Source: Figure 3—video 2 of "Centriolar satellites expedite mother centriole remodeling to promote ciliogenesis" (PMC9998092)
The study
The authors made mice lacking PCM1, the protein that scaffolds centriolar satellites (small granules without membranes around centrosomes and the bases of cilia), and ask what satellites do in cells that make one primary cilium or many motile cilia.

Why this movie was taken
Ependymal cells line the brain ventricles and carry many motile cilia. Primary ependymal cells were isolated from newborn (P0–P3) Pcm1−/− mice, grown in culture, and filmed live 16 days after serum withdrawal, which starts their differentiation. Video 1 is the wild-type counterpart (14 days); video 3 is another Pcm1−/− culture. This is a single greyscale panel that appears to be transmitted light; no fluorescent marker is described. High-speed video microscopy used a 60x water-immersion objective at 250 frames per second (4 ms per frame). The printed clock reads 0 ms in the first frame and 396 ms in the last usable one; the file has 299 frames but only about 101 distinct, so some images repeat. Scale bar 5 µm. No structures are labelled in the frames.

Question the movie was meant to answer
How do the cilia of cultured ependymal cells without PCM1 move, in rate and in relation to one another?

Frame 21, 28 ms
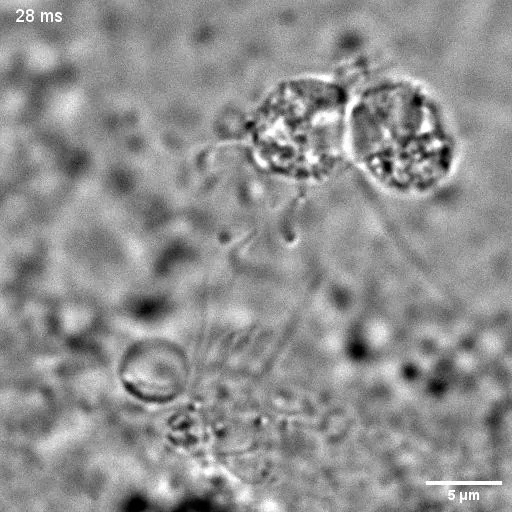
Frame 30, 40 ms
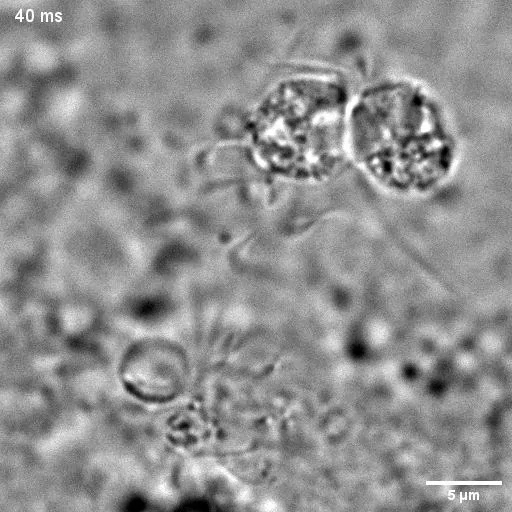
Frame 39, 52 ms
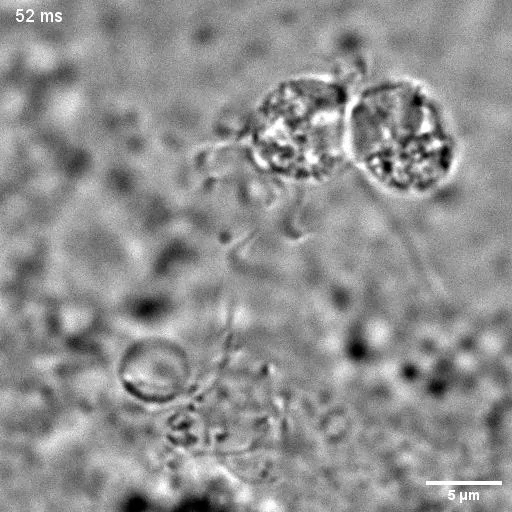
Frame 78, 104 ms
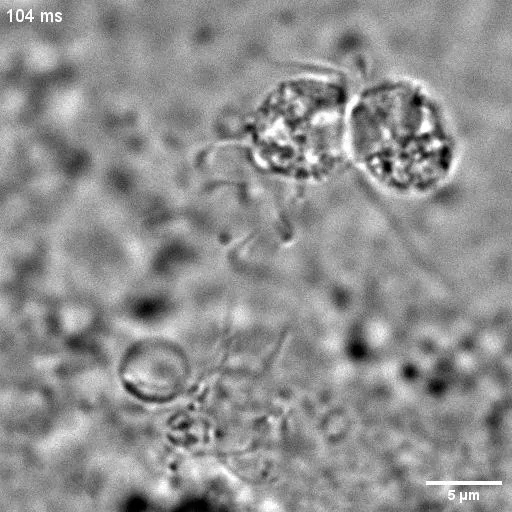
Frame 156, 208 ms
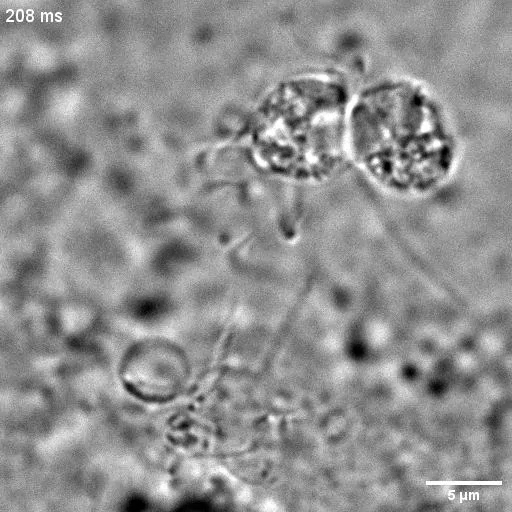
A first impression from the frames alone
The two neighbours may phase-slip between two near-locked states instead of drifting steadily. Seen: the tuft is lowest at about 16, 64, 116-120, 168-172, 216, 266, 312 and 360 ms (kymograph and notes). The neighbour is most extended at about 30, 78, 124, 166, 210, 250, 294, 340 and 386 ms, partly from sampled frames. Pairing these, extension follows the tuft low by about +15 ms in the first two cycles, falls to about -17 ms over the next four, then stays near -17 to -22 ms. While the lag shifts, tuft beats are longest (about 52-55 ms) and neighbour beats shortest (about 40-44 ms); at both ends the periods are closer (about 46-48 ms). Inference: two independent clocks should slip at a constant rate, whereas hold, slip and hold is expected of weakly coupled noisy oscillators (known from paired flagella). If real, coupling without PCM1 is weak but present, which changes the notes' conclusion that coupling is too weak to matter. With 4 ms sampling and a single slip, this is suggestive only.

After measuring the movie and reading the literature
One cilia pair: steady drift fits, not hold-and-slip
In one pair filmed for 0.4 seconds in a mutant brain-lining culture, a tuft of cilia and a cilium about 5 micrometres away beat at different rates (about 20 and 22.4 per second) and drift out of step by less than one full beat, and the unevenness of that drift is no larger than ordinary beat-to-beat jitter would give.

What cannot be settled comes first. The claim of weak coupling needs many slips and a preferred phase; this movie holds one pair, eight tuft beats and less than one full slip. It can only ask whether the slip is visibly more uneven than jitter.

Cilia that feel each other weakly may hold a fixed timing and then slip; cilia that ignore each other drift steadily. The first reader suggested hold, slip and hold between a tuft and a bent cilium about 5 µm away, without PCM1.

The timings are mostly right. The movie has 100 evenly spaced distinct images. The tuft beats every 49.5 ms with SD 2.4 ms, and its two long beats are real. Mean rates are 20.2 and 22.4 Hz. The neighbour's shortest beats, however, come mostly after the tuft's longest.

The shape of the drift is close to a line. Residuals are 2.1-2.4 ms rms, 2.7 ms for the reader's own times, and about 4 ms at most; automatic times give 1.5-2.4 ms. Independent clocks do as badly in 21-69% of simulated runs, depending on jitter, and slip rate is unrelated to phase. Injected slips up to 40 ms wide, in nine of nine settings, exceeded the measured departure.

Some measurements go the other way. The first 64 ms are slow: -0.7 to 0.9 Hz, then 2.9-4.1 Hz over the next 128 ms. The last event steps are near zero, although continuous phase still slips at 2.1-2.3 Hz there in all four windows. With shorter windows the departure grows to 0.056 cycle, and a very gradual late slip cannot be told from the data. An initial slow stretch is therefore seen in this pair, a final hold is not established, and coupling below about 2 Hz is not excluded.

In one wild-type movie, six of six region pairs show no drift at 43.5 Hz; in the other mutant movie three pairs are nearly locked and three drift close to a line. Neither of the two shows hold and slip. A third cilium here beats at about 16.7 Hz and crosses the elbow; how much it disturbs timing was not measured.

The paper reports slow, uncoordinated mutant cilia, scored by eye, without phase analysis; the three supplements to Figure 3 do not show ependymal beat timing. Linear drift and slips in paired flagella are known from Volvox and Chlamydomonas. I score two-state slipping as not real on present evidence, and the drift as ordinary. Independence is inferred.

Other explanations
(1) Hold, slip, hold from weak coupling. For: slow first 64 ms and near-zero last event steps. Against: no terminal hold in continuous phase in 4 of 4 windows; no phase-dependent rate; at the observed mean slip, simulated departures as small as those seen occur in 2% or fewer of runs at coupling 3 Hz or more, 11-13% at 2 Hz, 28-48% at 1 Hz. About 5%. (2) Coupling below about 2 Hz that modulates without holding: not excluded; about 10%. (3) The tuft's own slow beats 2-3 (52.7, 53.4 ms) speed the slip there without coupling: consistent, and part of the best explanation. (4) Crossing cilia: a separate cilium at about 16.65 Hz sweeps across the elbow and could disturb timings; its effect was not measured. About 5% as sole cause. (5) Frame artefact: excluded by regular triplets.

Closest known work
Nearest opened: PMC4113993 (passages), Volvox flagella in pairs: linear drift when far apart, synchrony broken by slips at middle distance, locking when close. Same: two neighbours with several to 10 percent mismatch. Differs: about 100 s records and controlled spacing, against 0.4 s here. PMC3973360 (passages), Chlamydomonas: slips in otherwise locked pairs over thousands of beats, and drifts when synchrony is lost; this is the reader's analogy and differs in that no lock is shown here. PMC9940908 (passages), zebrafish nose and brain: frequency differences confine synchrony to local patches. Left as new: nothing beyond one measured drift rate in a Pcm1-/- culture.

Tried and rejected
Raw elbow-spot trace and threshold crossings gave spurious events from crossing cilia; replaced by kymograph reading and smoothed extrema. The AICc preference for a line (19-22 units) is given no weight: with 8 points it penalises the five-parameter curve too heavily. Single-ROI trace of the 16.7 Hz cilium unusable; its phase came from demodulation. Structure below the tuft too uncertain (split error 0.13 cycle). Wild-type phase at 21.7 Hz rejected, no peak there; whether 43.5 Hz is the beat rate or its harmonic is unsettled. Full-frame spectrum ran out of memory, redone on binned data. Phase of pairs with the third cilium depends on window (rms 0.015-0.102), so no claim is made from it beyond its different rate.

